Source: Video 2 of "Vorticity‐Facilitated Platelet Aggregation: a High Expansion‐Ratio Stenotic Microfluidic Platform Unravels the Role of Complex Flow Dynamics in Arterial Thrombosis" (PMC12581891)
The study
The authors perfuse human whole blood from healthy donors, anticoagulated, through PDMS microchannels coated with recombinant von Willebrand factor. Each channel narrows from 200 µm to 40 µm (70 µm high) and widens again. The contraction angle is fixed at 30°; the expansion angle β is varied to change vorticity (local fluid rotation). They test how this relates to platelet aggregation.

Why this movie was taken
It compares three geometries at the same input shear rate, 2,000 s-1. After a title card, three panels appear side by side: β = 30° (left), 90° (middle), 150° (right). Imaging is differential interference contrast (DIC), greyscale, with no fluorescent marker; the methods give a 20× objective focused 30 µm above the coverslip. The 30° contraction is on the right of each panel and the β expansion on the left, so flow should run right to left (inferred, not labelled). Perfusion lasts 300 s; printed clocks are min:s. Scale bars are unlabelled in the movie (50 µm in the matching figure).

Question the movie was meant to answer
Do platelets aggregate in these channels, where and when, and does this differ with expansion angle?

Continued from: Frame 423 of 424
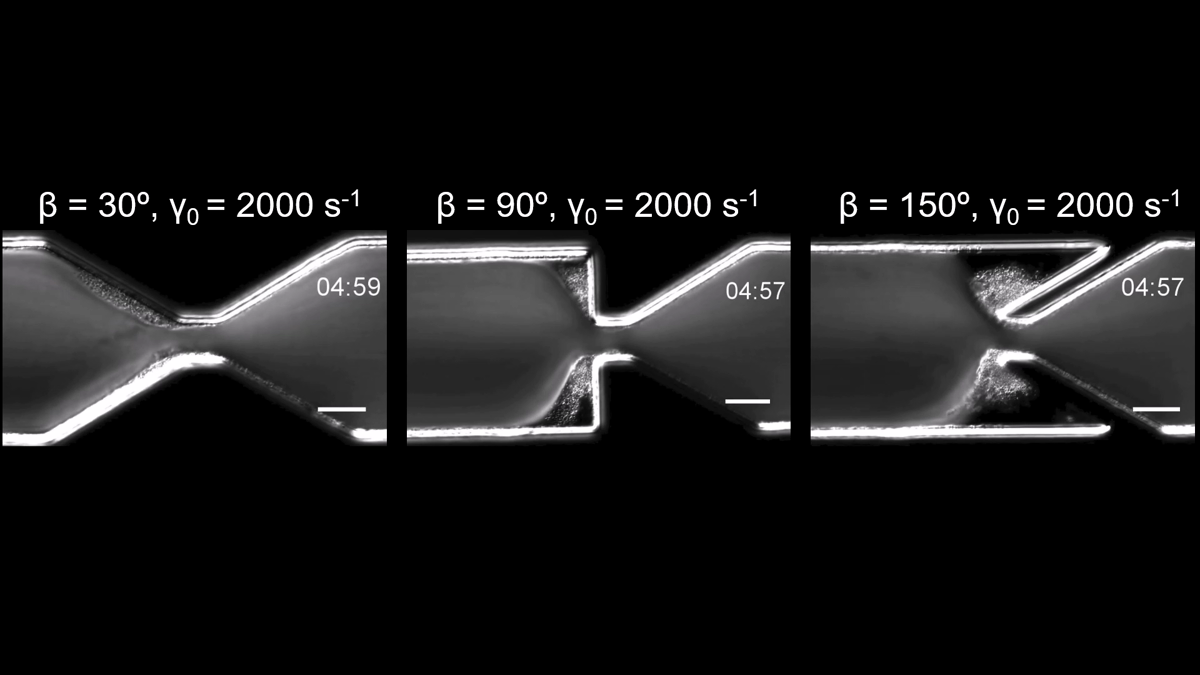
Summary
At a narrowing like this, from other work, red cells push platelets toward the wall, sheared VWF captures them through GPIbα, and activated αIIbβ3 binds them together. Beyond the throat, the 90° and 150° outlets separate the flow, leaving sheltered fluid beside a fast jet. At 150°, eddies stirred blood cells from the start, small deposits sat on both throat lips by 0:08, and convincing growth came at 14–23 s. Platelets then repeatedly added outer material and lost it (about 0:25, 1:10, 2:05–2:11, 3:46 and 4:12), usually over a retained base. At 90°, a granule held on the step from 0:10, and large masses formed from 0:43 to 0:53, one by a jump within two seconds; it failed at 2:27 and regrew by 3:27. At 30°, platelets built deposits on the expansion walls from 0:18 onward, but bulky ones lasted only about 5–15 s; a large wedge came at 2:07 and left at 2:18, and a late wall layer was still growing at 4:59. At the end, sizeable aggregates remained behind both abrupt expansions. Platelet identity and the molecular steps are inferred.

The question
Partly answered. Probable platelet aggregates formed at all three angles, mostly just past the throat, with some material on the 90° throat wall. Onset did not follow the angle clearly: lip deposits at 150° (0:08, frame 162), a granule at 90° (0:10, frame 163), a wall bump at 30° (0:18–0:25, frames 171–177). What differed was retention. At 150° the larger lip aggregate stayed to the end; at 90° one corner mass persisted from about 0:52 (frame 201) although it shed pieces; at 30° every bulky deposit before the last was lost (frames 178, 184, 279, 331). The clear contrast is therefore between abrupt, sheltered outlets and the gentle one. In a companion movie, a second 150° run at 2,000 s-1 also built lasting aggregates on both lips, visible by 0:59, and a 1,000 s-1 run stayed sparse. Platelets are unlabelled, and one channel per angle here cannot separate vorticity from shelter, residence time or chance.

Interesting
First, platelets at 30° attached and left in repeated short cycles, on both walls. Similar cycles of unstable adhesion and embolism were reported in a severe stenosis (PMC6627598), and simulations predict VWF–platelet aggregates that grow at a wall, lift off and dissolve (PMC12687593). Fairly sure of the cycles, unsure of the cause. Test by labelling platelets and VWF, counting lifetimes per angle, and blocking αIIbβ3.

Second, large masses failed, often leaving a base. The 90° mass smeared and vanished within two seconds, then regrew at the same step; a piece of the opposite wedge was seen separating at 2:49, and at 150° a tethered piece was drawn into the stream from 3:46 to 3:51. A tightly bound core under a weakly activated shell, as described in arterial thrombi (PMC13004377), could explain the retained base. Sure of the losses, unsure of the cause. Test with P-selectin and active αIIbβ3 labels, P2Y12 block, and downstream collection of emboli.

Third, the 150° pockets switched between swirling blood and nearly cell-free fluid. Filling of one pocket showed no relation to the size of the aggregate beside it, but blood rushed in as that aggregate tore at 2:05, 3:46 and 4:12. Intact aggregates might seal in ADP or thromboxane, or the same flow disturbance might cause both. Low confidence. Test with a dye pulse, labelled red cells, and inert obstacles shaped like the aggregates.

